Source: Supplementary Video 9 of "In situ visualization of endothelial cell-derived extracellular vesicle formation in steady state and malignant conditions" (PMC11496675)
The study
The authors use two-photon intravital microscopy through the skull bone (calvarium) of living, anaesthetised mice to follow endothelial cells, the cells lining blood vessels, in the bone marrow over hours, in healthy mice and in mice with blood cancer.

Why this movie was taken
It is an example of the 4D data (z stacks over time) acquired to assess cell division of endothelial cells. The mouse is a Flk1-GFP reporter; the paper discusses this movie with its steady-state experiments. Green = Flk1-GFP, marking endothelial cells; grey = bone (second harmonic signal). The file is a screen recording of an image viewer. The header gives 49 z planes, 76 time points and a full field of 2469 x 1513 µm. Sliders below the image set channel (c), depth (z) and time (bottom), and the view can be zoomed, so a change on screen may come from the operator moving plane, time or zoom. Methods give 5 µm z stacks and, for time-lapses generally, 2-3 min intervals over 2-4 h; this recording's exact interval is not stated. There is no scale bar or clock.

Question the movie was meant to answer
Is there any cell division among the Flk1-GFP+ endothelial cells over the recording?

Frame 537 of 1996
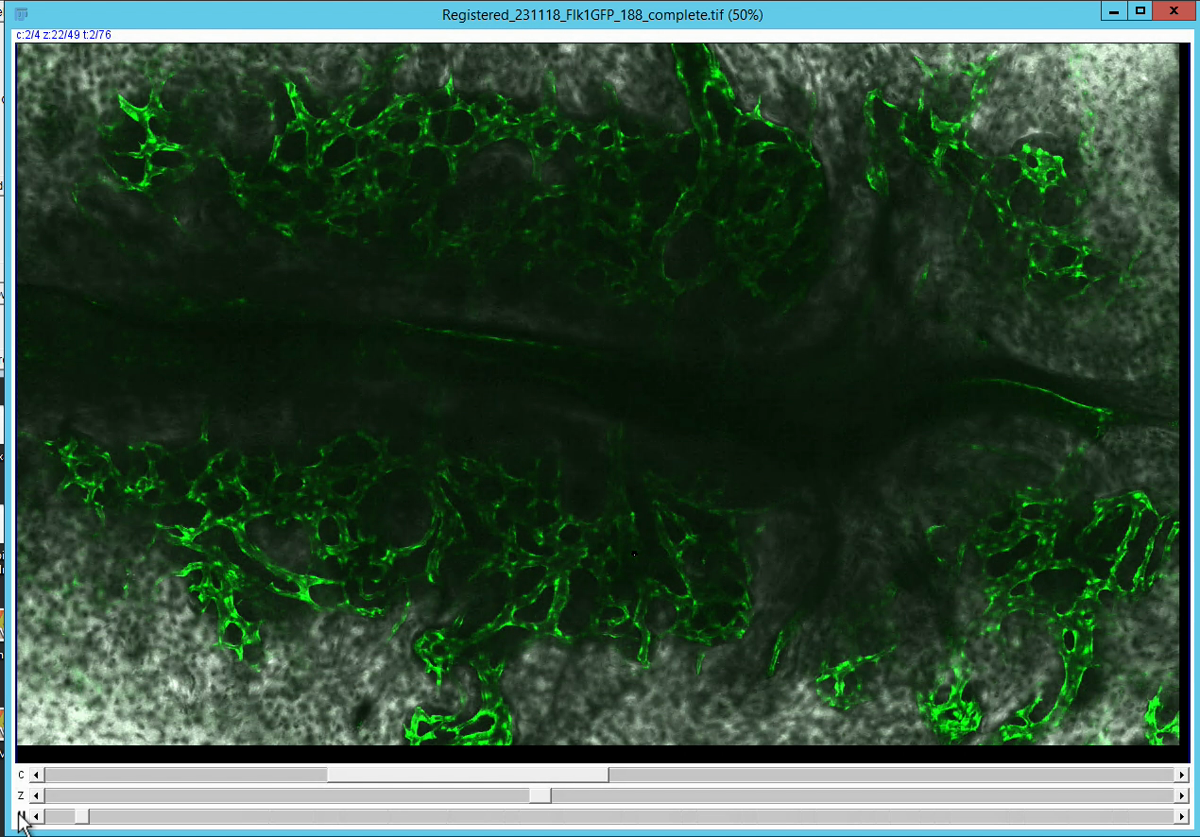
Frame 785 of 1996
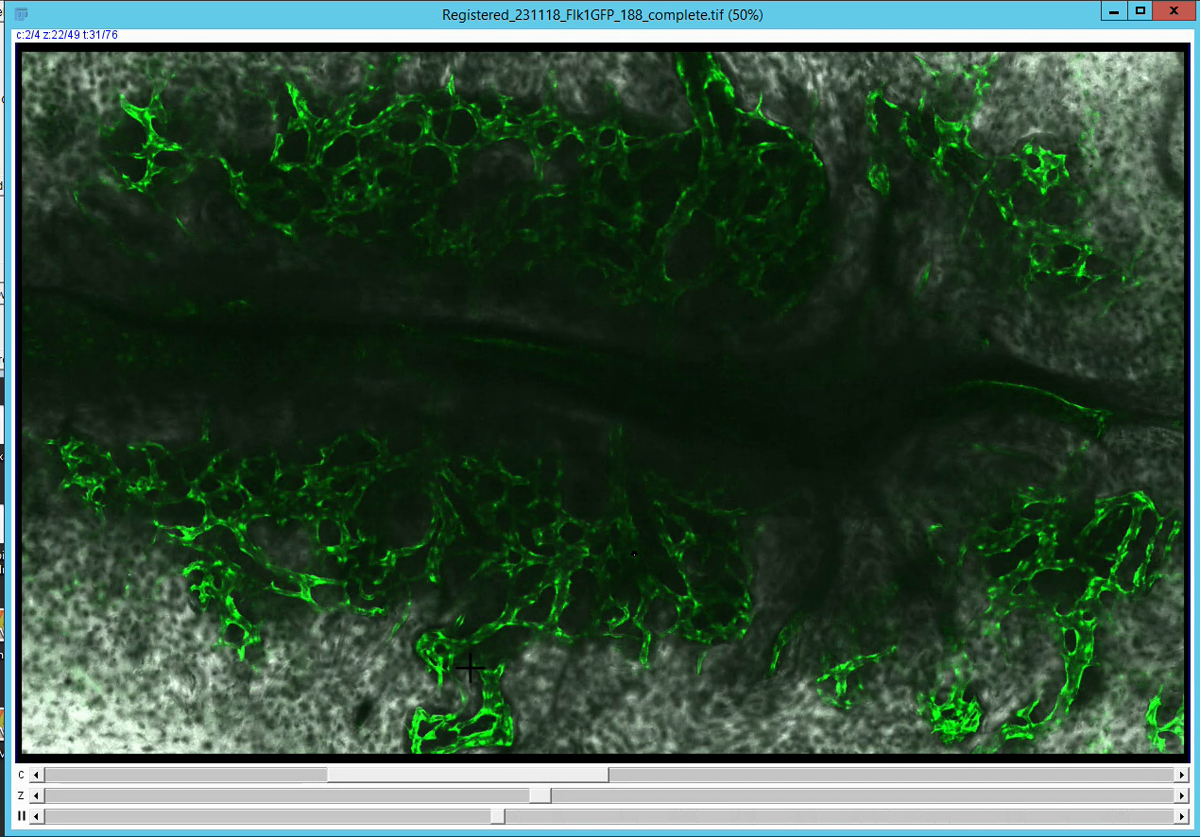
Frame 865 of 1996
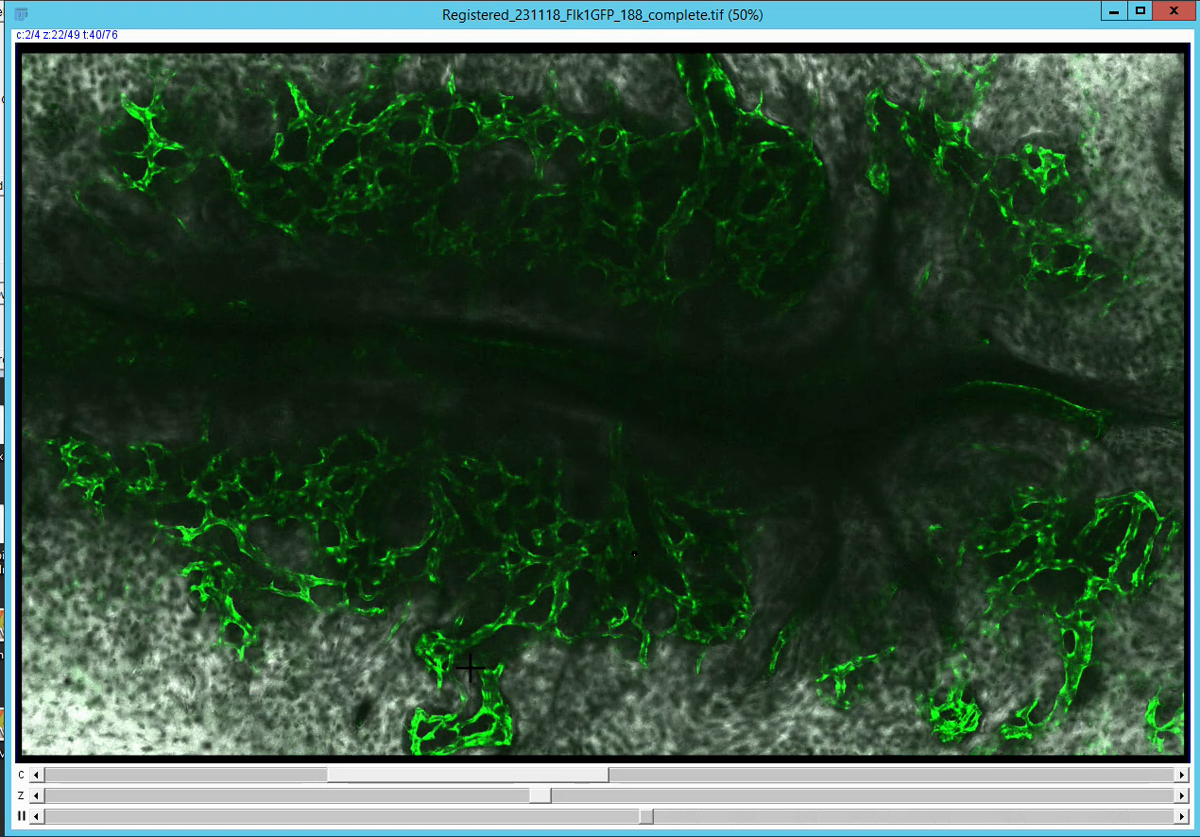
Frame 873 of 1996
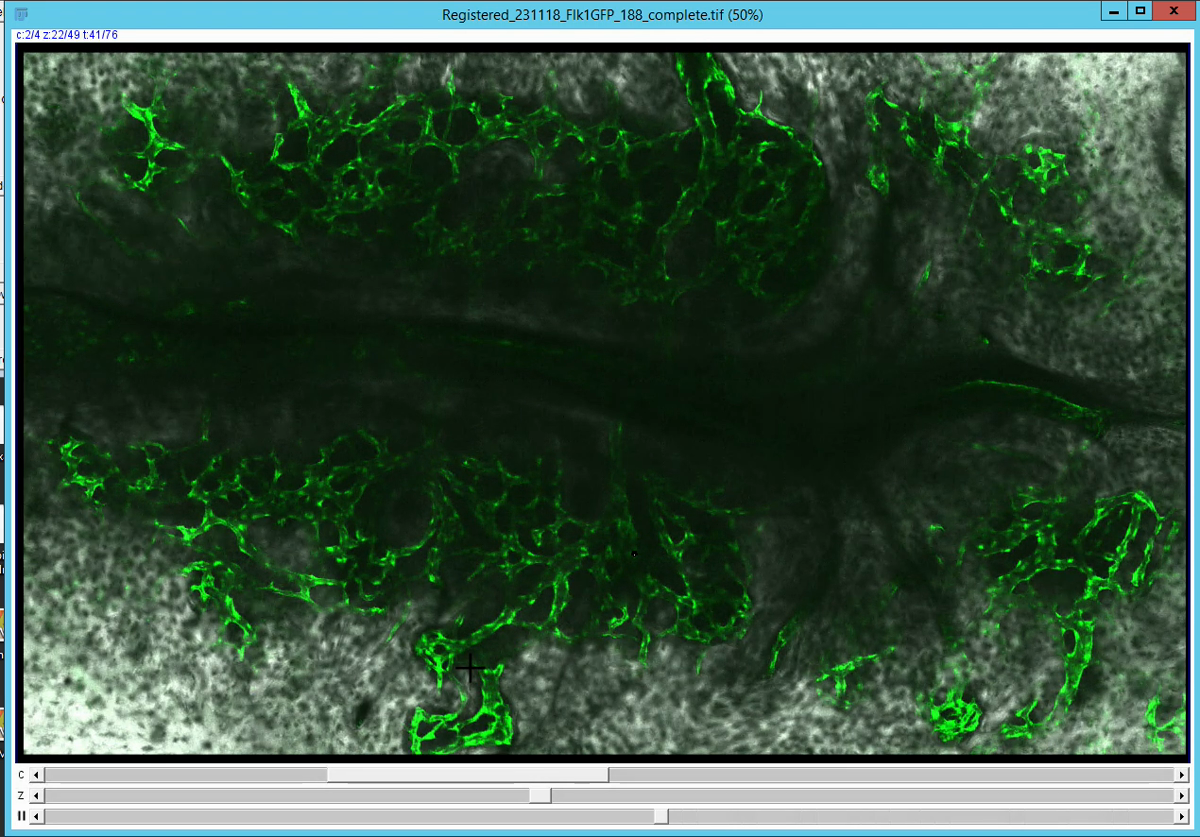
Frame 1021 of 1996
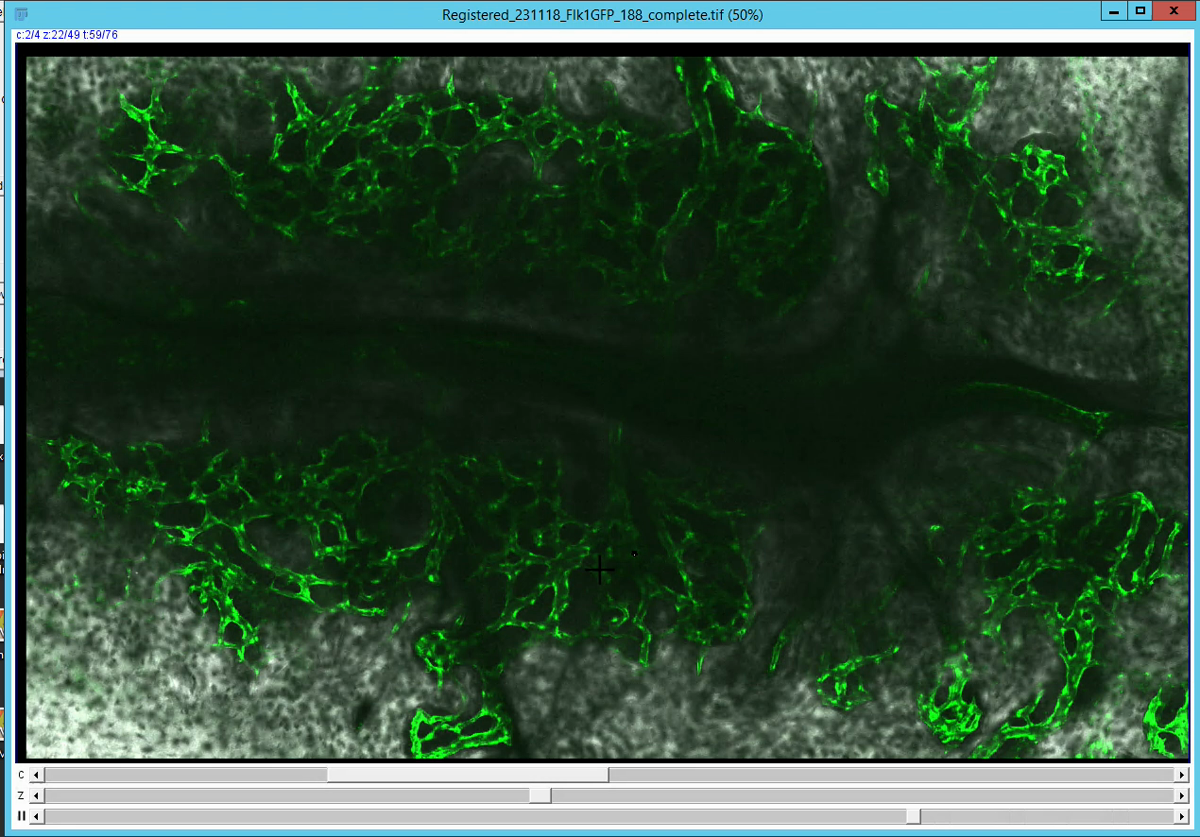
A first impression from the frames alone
One midline vessel fades and slides over the recording while the sinusoids and a second midline strand stay visible. The strand is clear at t1-t24 and only a trace by t43-t76, and the closer replay of the same data shows the same loss. The second strand farther along the band persists, so uniform bleaching or a whole-field depth shift fits poorly. Earlier matching put the marrow at its original plane or about 5 µm shallower during the loss. That should have brightened this strand, which was stronger in shallow planes. The strand also moved roughly 5-10 µm toward the marrow. Best guess: soft suture tissue tilted or slid relative to bone and marrow. A more interesting alternative is narrowing or collapse of one suture vessel under anaesthesia or light exposure.

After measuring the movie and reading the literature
Walls of a midline skull vessel draw together
In one living mouse, the two glowing walls of a vessel-like tube in the midline seam of the skull moved towards each other during hours of imaging while the bone edge beside them stayed put, so the tube either narrowed or sank so that the image now cuts nearer its roof.

What cannot be tested comes first. After the first time point the movie shows only one plane, z22, and no blood dye. It can show that vessel walls moved in that plane, not whether the whole vessel narrowed, whether flow changed, or why.

The reported fading and sliding are real. The strand loses roughly half or more of its summed GFP in 4 of 4 segments by t52-58 while marrow GFP does not fall. Marrow patches stay near their starting depth to the end, z20-23. Bleaching and whole-field focus drift therefore fit poorly.

The strand is one of two parallel lines around a dark gap, like the side walls of a tube. From about t18 the two lines move towards each other. A two-wall fit gives narrowing in 3 of 4 segments: about 43 to 18, 64 to 25 and 69 to 36 µm; the fourth began with too faint a wall. The adjacent bone edge moves by 2 pixels or less. A pure sideways slide, the first reader's best guess, cannot do this.

Could the plane simply cut another part of the same tube? In two segments no t1 plane from z14 to z26 is as narrow as the late state. In the third, z14 is. The strand patch as a whole also comes to resemble z14, the shallowest plane examined. So either the tube narrowed or flattened (about 0.5), or the soft suture contents sank by more than about 40 µm and z22 now lies near the roof (about 0.35). The strand's dimming does not decide between these.

The second midline strand also shifts inward, but only 1 of its 3 segments narrows beyond what depth gives. Marrow vessels are a weak control: 3 of 10 transects held steady, two narrowed somewhat and the rest lost a wall or were uninformative. I do not claim that marrow vessels kept their width.

The paper's Supplementary Fig. 3 shows Evans Blue filling a large midline channel in other mice, which supports a vessel there but may be the sinus below; panel d reports zero divisions, the purpose of this movie. Nothing viewed or read measures vessel width over time. No other opened movie follows the midline. The nearest opened paper, PMC7156750, describes drug-evoked constriction of marrow arteries.

One mouse, one field, one plane. The raw 4D file would decide: follow roof, floor and both walls at late times.

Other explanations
1) Suture contents sank by more than about 40 µm relative to bone, so z22 cuts near the vessel roof. For: strand patch best matches z14 from t36; segment 1 closes to 15 px at z14; interior GFP rises. Against: segments 3-4 have not closed at z14 (53-55 px), planes shallower than z14 were never shown, and bone and marrow hold within about two planes. About 0.35, the leading rival. 2) Sideways tilt or slide of soft tissue (the first reader's best guess): a pure slide cannot move two walls in opposite directions; 0.04. 3) Whole-field focus drift: marrow stays at z20-23; 0.03. 4) Bleaching or GFP loss alone: does not move walls; 0.03. 5) Registration or tile distortion: bone edge and neighbouring banks stay within 1-2 px; 0.05.

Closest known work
PMC7156750 (opened, passages read): intravital calvarial marrow; norepinephrine applied to the skull constricts marrow arteries but not significantly sinusoids. Same: live change in vessel calibre in the calvarium. Different: drug-evoked, arterial, narrower vessels. Left as new, if real: untreated, slow inward movement of the walls of a midline suture vessel. PMC11568297 and PMC8553857 were seen only as search listings, not opened. Four searches found no report of it. That veins change calibre with pressure is established knowledge.

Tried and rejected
Whole-field depth drift. Bleaching. Strand position versus depth at t1: rejected for segments 3-4, not for segment 1. First strand-2 measure gave unstable positions and was replaced by a check. Outer-width measure of marrow vessels was unstable; peak spacing held in only 3 of 10. My earlier claims that most marrow widths held and that 2 of 2 midline vessels narrowed are withdrawn.

